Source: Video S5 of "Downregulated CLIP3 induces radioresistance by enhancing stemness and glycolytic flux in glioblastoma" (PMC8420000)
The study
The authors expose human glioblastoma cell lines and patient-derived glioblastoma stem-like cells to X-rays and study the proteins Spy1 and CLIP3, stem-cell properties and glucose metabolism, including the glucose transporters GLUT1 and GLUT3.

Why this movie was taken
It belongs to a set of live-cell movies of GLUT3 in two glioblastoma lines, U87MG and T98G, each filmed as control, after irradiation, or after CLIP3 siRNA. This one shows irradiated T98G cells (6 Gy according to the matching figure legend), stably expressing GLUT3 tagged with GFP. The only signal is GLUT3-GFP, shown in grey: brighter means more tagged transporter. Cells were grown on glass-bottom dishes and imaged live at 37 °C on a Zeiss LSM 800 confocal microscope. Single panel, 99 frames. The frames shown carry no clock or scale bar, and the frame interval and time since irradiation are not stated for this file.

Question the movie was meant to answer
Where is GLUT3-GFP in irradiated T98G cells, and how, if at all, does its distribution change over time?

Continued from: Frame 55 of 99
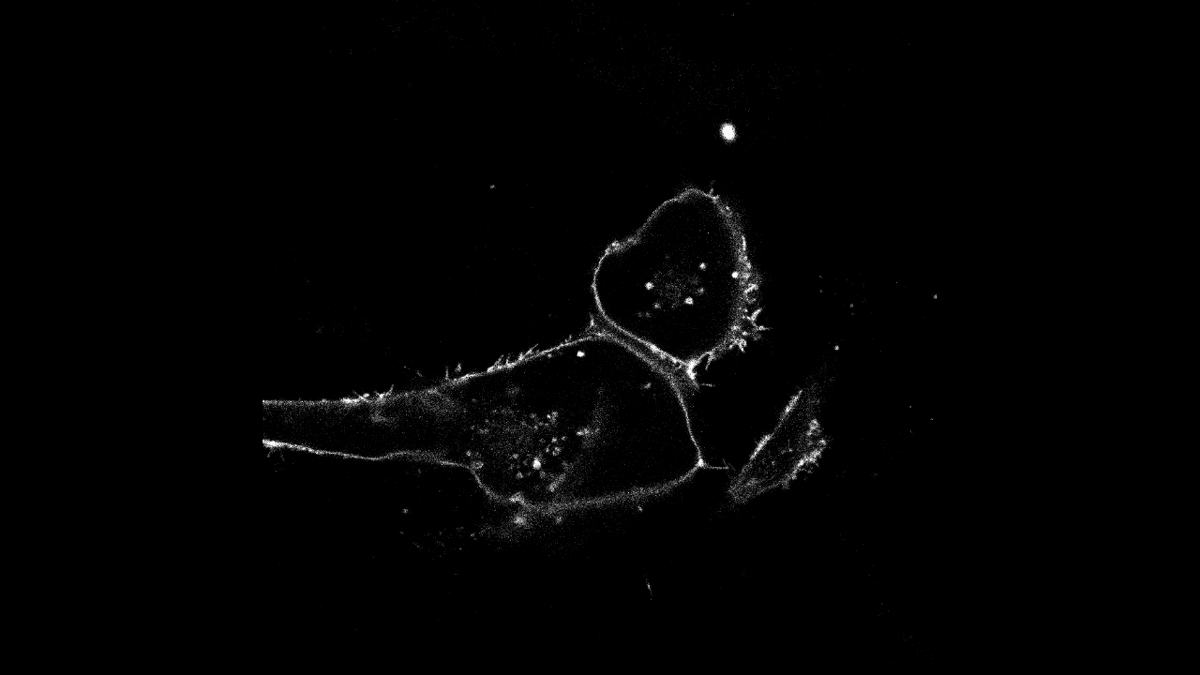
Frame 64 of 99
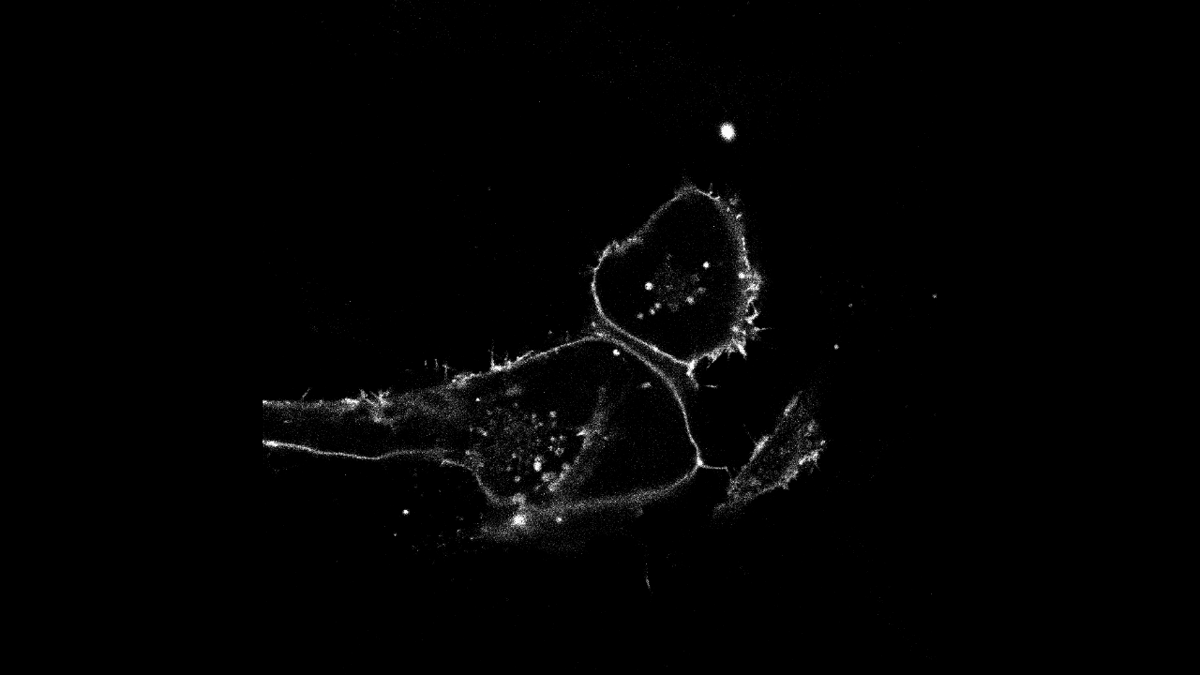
GLUT3 keeps its rim-and-puncta split, but one carrier in the elongated cell completes a long run along the cortex. The punctum under the free edge advances toward the contact through about frame 61, pauses until frame 63, then jumps by frame 64 to lie just beneath the contact membrane. This run-pause-run pattern in one direction suits a motor-driven carrier better than diffusion. It stays compact and follows the membrane without merging, so it shows GLUT3 being moved near the surface, not inserted.

The vesicle cluster does more than jostle. At its lower end a small spot and a faint oval seen around frame 60 give way by frames 62–64 to a ring clearly wider than the one there in the first frames. Two compartments fusing, one swelling, or a large endosome or lysosome entering focus could explain this.

In the rounder cell, the outer punctum remains discrete against the rim but dims slightly, which again does not establish fusion. The elongated cell's curved band, lower-margin haze and narrow-arm ruffle strengthen together by frame 64, again pointing to focus. Its far-corner spike reaches the dim neighbour, where it meets what is probably the neighbour's own short process, which has pointed toward this corner since the start; adhesion cannot be judged.

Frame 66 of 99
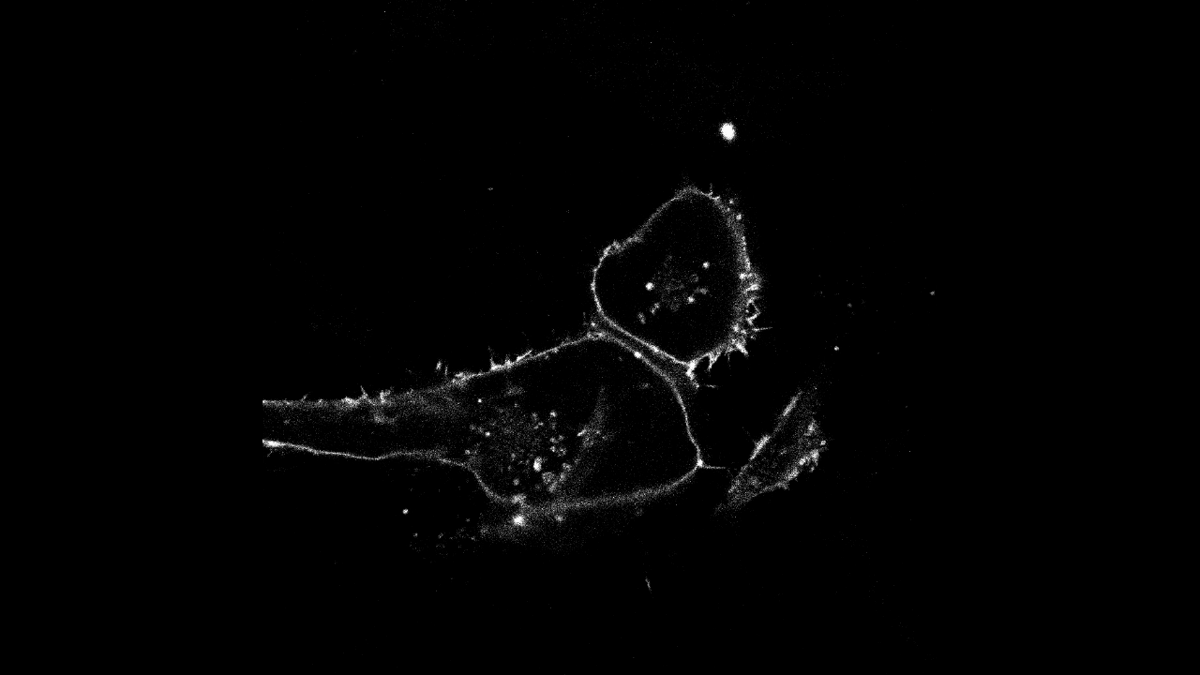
GLUT3 keeps its rim-and-puncta split, but the elongated cell's travelling carrier now reaches the surface. At frame 64 it lies just inside the contact membrane; by frame 65 it has jumped further along the contact and sits in the rim, where it barely moves through frame 66. A fast run followed by arrest at the membrane fits a motor-driven carrier captured and docked at the cortex, a strong candidate for delivery of GLUT3 to the surface. It looks slightly dimmer but stays compact, with no spread into the adjacent membrane, so fusion is still not shown.

The far-corner spike appears to lose contact with the dim neighbour: the oblique process linking them, probably the neighbour's own, fades by frame 66 as the curved band's lower part, lower-margin haze and narrow-arm ruffle weaken. Defocus explains that fading, although the spike itself is also slightly shorter, perhaps the start of retraction. The clustered compartments, including the large ring at their lower end, stay in place, while a long upright filopodium on the free edge shortens by frame 66.

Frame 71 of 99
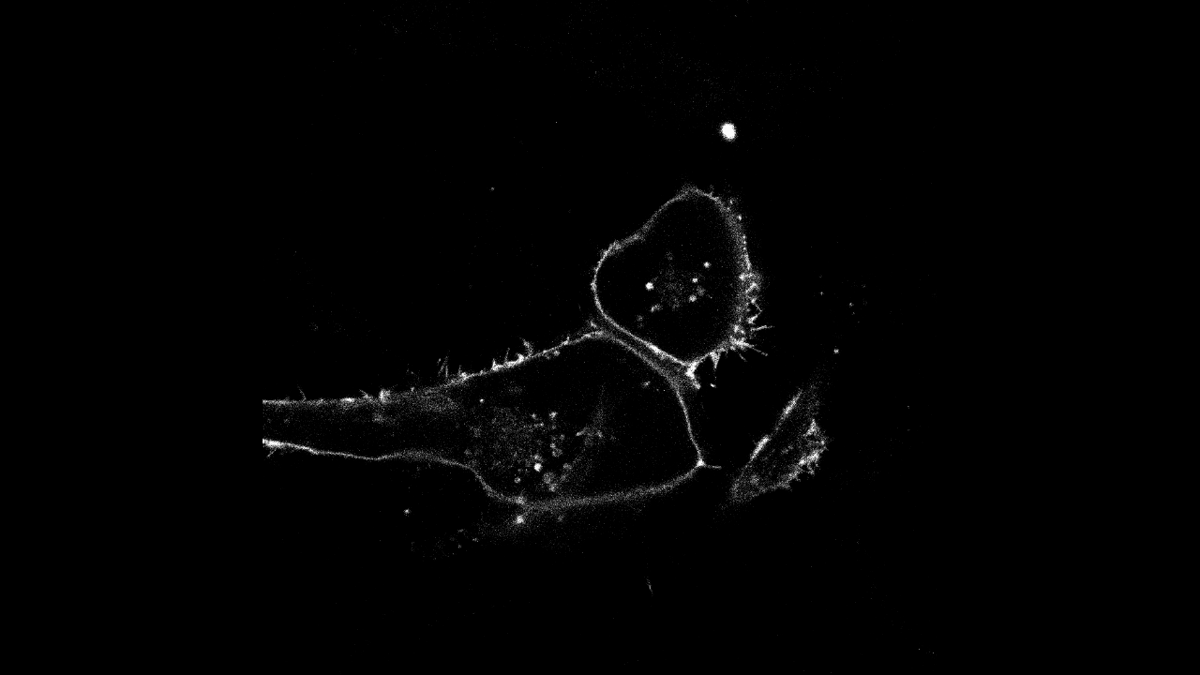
GLUT3 keeps its rim-and-puncta split, but the docked carrier in the elongated cell is lost over two frames. Bright in the contact membrane at frame 66, it is fainter and a little further along the contact at frame 67, and gone by frame 68. Fusion, with the transporter spreading into the rim, could remove a punctum this way, but the membrane on either side does not brighten at all. A general focus change fits poorly too, since the curved band and lower-margin haze were as strong at frames 64–65, when the spot was bright, as at 67–68. The carrier itself sliding along the contact and out of the optical section is the most economical reading, and delivery remains unproven.

The band and haze peak around frames 67–68, then weaken together. The oblique process beside the far-corner spike reappears and fades with them, but the spike itself keeps shortening through frame 71, so having touched the neighbour it is now retracting.

The large ring at the cluster's lower end persists. In the rounder cell, one chain punctum brightens by frame 71 while the contact-facing end dims, probably through changes in depth. Filopodia on the elongated cell's free edge regrow and curl, consistent with continuing actin turnover.

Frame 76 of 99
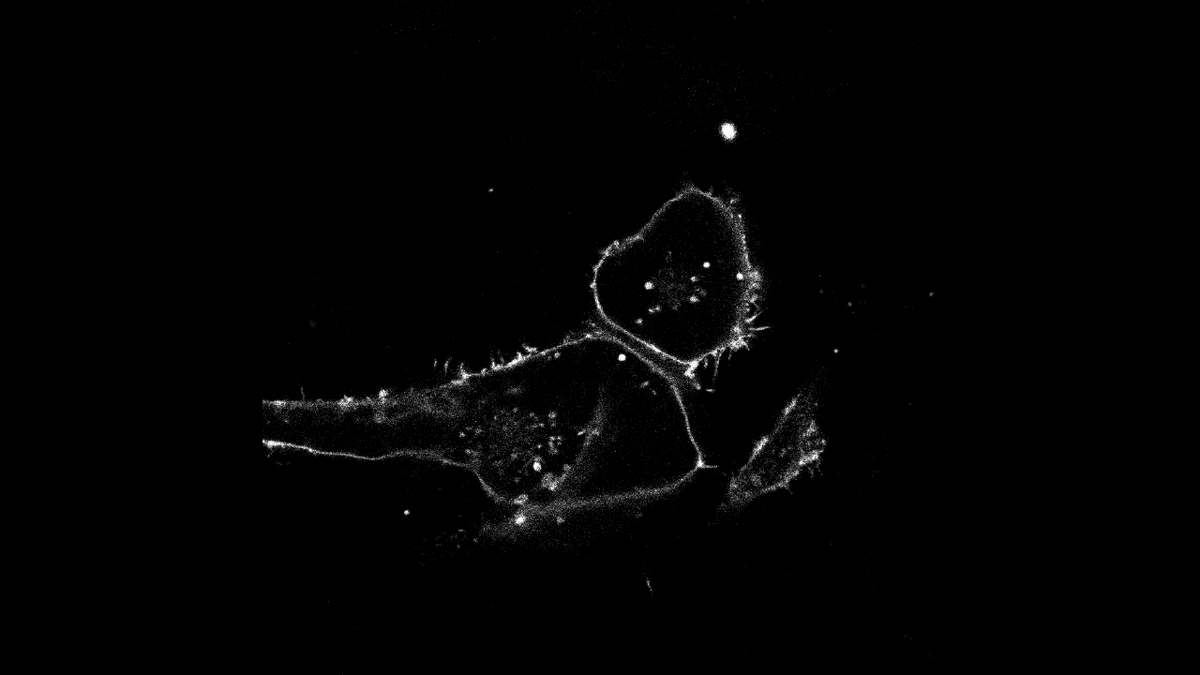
GLUT3 keeps its rim-and-puncta split, but a carrier in the elongated cell now heads inward from the contact. A punctum becomes visible in the contact membrane at frame 73, within about its own width of where the docked carrier disappeared. It brightens at frame 74, lies just inside the rim at frame 75 and is well clear of it by frame 76, as bright and compact as the carrier that arrived. This is most simply the same vesicle coming back into the section and being released without fusing, although the gap of about five frames leaves fresh endocytosis possible; no budding step is resolved. Because the curved band is weak when the spot returns, a general focus change does not explain it.

In the rounder cell, the carrier held at the inner face of the free rim has stayed there throughout and simply brightens by frame 75. Fine spikes near the contact's outer corner lengthen, probably by actin assembly. At the cluster's lower end, the large ring gives way to an irregular patch adjoining the curved band, through deformation, merging or a change in depth. The band and haze strengthen together by frame 76, again suggesting focus.

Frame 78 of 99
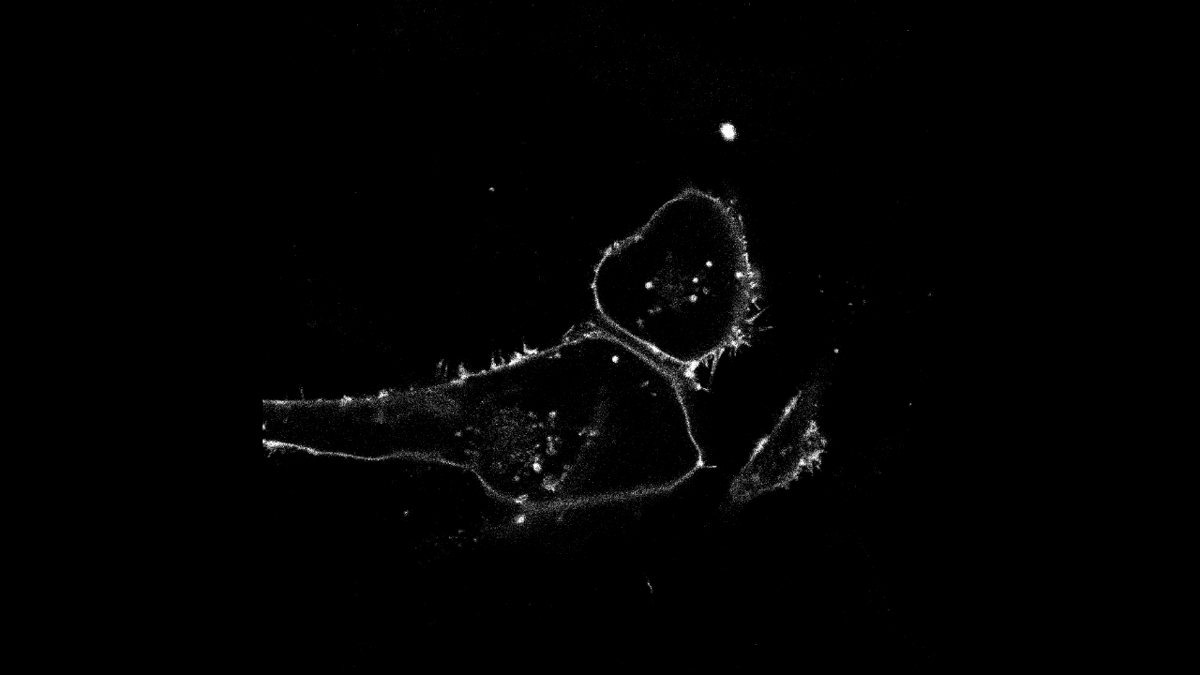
The elongated cell's inward-moving carrier keeps travelling but slows. It shifts more between frames 76 and 77 than between 77 and 78, heading away from the contact and back toward the free-edge side of the cell. It stays compact even as the curved band, lower-margin haze and spot outside the cell dim together, probably through defocus. This continued one-way movement fits a motor-driven endosome or released carrier, and the slowing may be the start of a pause. GLUT3 in this vesicle remains internal, but its origin by endocytosis is still unproven.

Where the free edge meets the contact, the elongated cell's nearly smooth membrane lifts into a small looped fold by frame 78. Actin-driven ruffling or spike formation is likely, carrying surface GLUT3 with it. At the contact's outer corner, fine spikes converge into a loop.

In the rounder cell, the rim-associated punctum persists and the contact-facing chain puncta dim, so GLUT3 shows no net redistribution.

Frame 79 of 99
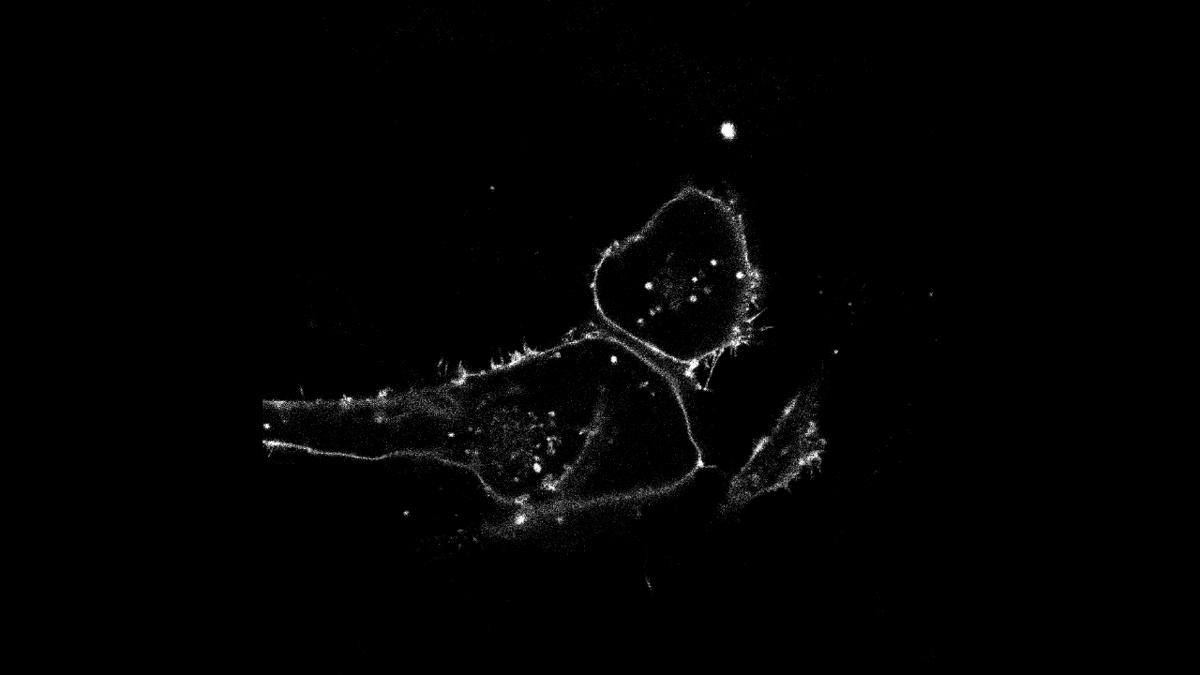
The elongated cell's inward-moving carrier has now almost stopped. It shifts only a little between frames 78 and 79, staying compact and clear of the contact membrane, so the slowing noted earlier has become a pause, as expected if a motor detaches or the vesicle is tethered. GLUT3 in it stays internal.

The clearest movement is elsewhere in the same cell. A small punctum beside the cluster steps most of its own width toward the narrow arm and brightens. Its steady drift in that direction since about frame 75 suggests it is leaving the cluster on a motor.

In the rounder cell, the outermost chain punctum takes a small step toward the free rim while its neighbours barely move, so this is movement of one vesicle rather than of the whole cell. One step cannot establish directed export. The rim-associated punctum stays discrete.

The contact-facing chain puncta brighten again just as the elongated cell's curved band and lower-margin haze strengthen, so their dimming at frame 78 was probably defocus, not GLUT3 loss. The other clustered compartments hold their places, with no net redistribution of GLUT3.

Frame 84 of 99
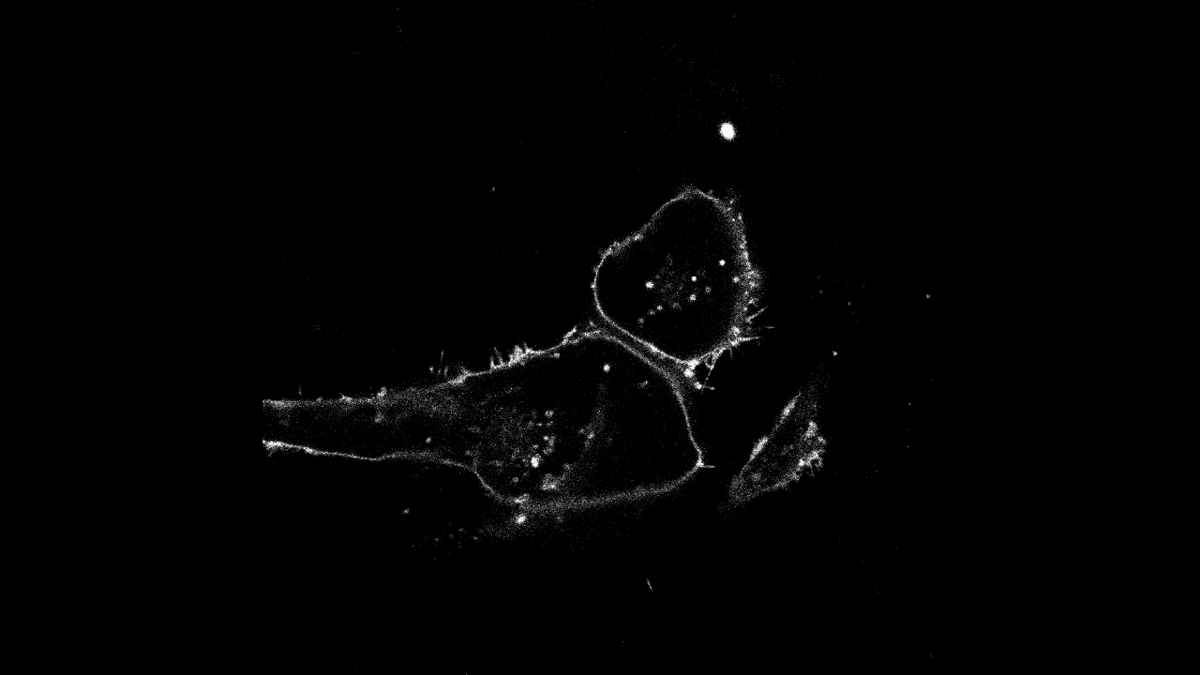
GLUT3 carriers move in several directions at once, with no net shift between rim and interior. In the elongated cell, the inward-moving carrier stays paused through about frame 81, then moves deeper into the cell, mainly between frames 82 and 83. Resuming away from the contact supports motor-driven transport with pauses. The smaller punctum that left the edge of the vesicle cluster moves out into the narrow arm. It steps at frame 80, pauses to frame 82, then moves on at frames 83 and 84. It is visible in every frame, so this is a genuine outward run with a pause.

In the rounder cell, the outermost chain punctum continues toward the free rim in small steps, strengthening the case for outward transport hinted at frame 79. Meanwhile the rim-associated punctum separates slightly from the membrane by frames 82–83, still compact, then dims. It was therefore probably held at the cortex rather than fusing; its dimming may be defocus.

A slanted filopodium projects from the elongated cell's free edge at frames 82–83 and is largely gone by frame 84, through retraction, swinging or defocus. The far-corner spike stays short.

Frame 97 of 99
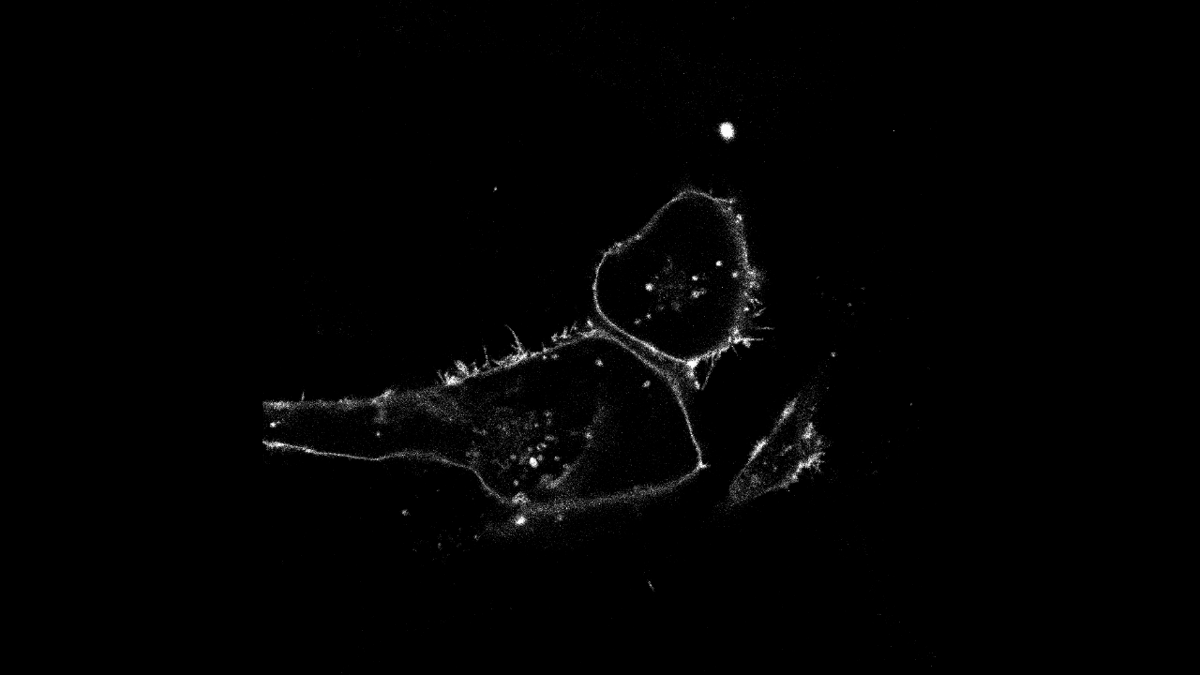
GLUT3 keeps its rim-and-puncta split, while the clearest transport is now in the elongated cell's narrow arm. The small punctum that left the vesicle cluster keeps moving outward through frame 97, quickly until about frame 92 and then more slowly. Sustained one-way travel supports a motor-driven carrier. A second, brighter punctum enters from beyond the imaged end of the arm at about frame 87, moves toward the cell body until about frame 91, and then holds. The arm therefore carries GLUT3 compartments in both directions, as microtubule transport with opposing motors would. Neither is seen fusing.

The carrier that came from the contact now creeps toward the free edge and dims, so its inward run has given way to slow drift. In the rounder cell, the outermost punctum fades and returns without getting nearer the rim, so the directed export I favoured at frame 84 was not sustained.

The elongated cell's free edge changes most at the surface. It grows more and longer spikes, and the GLUT3 signal just outside it roughly doubles over what it was at frames 71–80. The looped fold near the contact breaks up into short spikes. Actin remodelling probably drives both, carrying surface GLUT3 into the spikes, which need not mean more transporter at the surface.

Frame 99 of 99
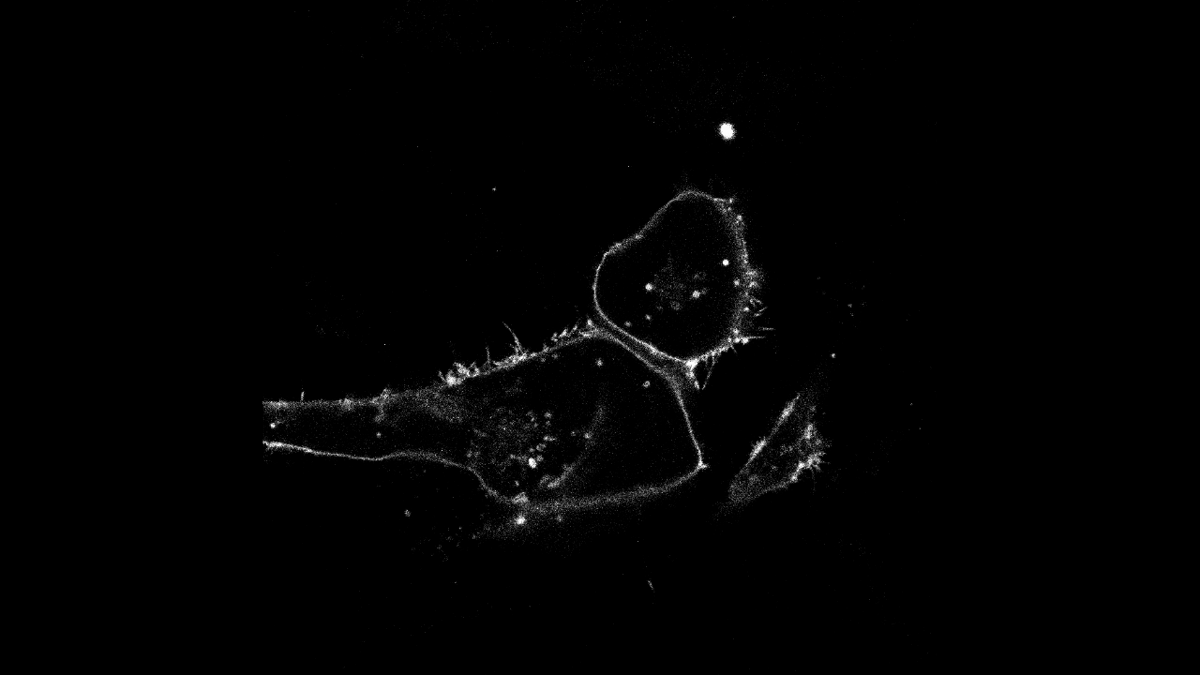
GLUT3 carriers in the rounder cell make a last set of outward moves, while the overall split between rim and interior stays unchanged. Between frames 97 and 98 the outermost punctum steps toward the free rim, then holds at frame 99, bright and still short of the membrane. This only regains the position it had reached around frames 84–85, so it has wandered back and forth rather than advanced. A rim-associated punctum slides along the cortex in the same step, and the spot at the chain's contact-facing end edges steadily toward the contact while its neighbour stays put. Such independent movement suggests separate motor-driven vesicles. One inner punctum fades as a neighbour brightens, through merging or a change in depth.

In the elongated cell, the arm puncta and the carrier that came from the contact barely move.

Across the movie, GLUT3 remains prominent at the surface while its compartments traffic in several directions. No fusion is resolved, and irradiation's contribution needs the control movie.

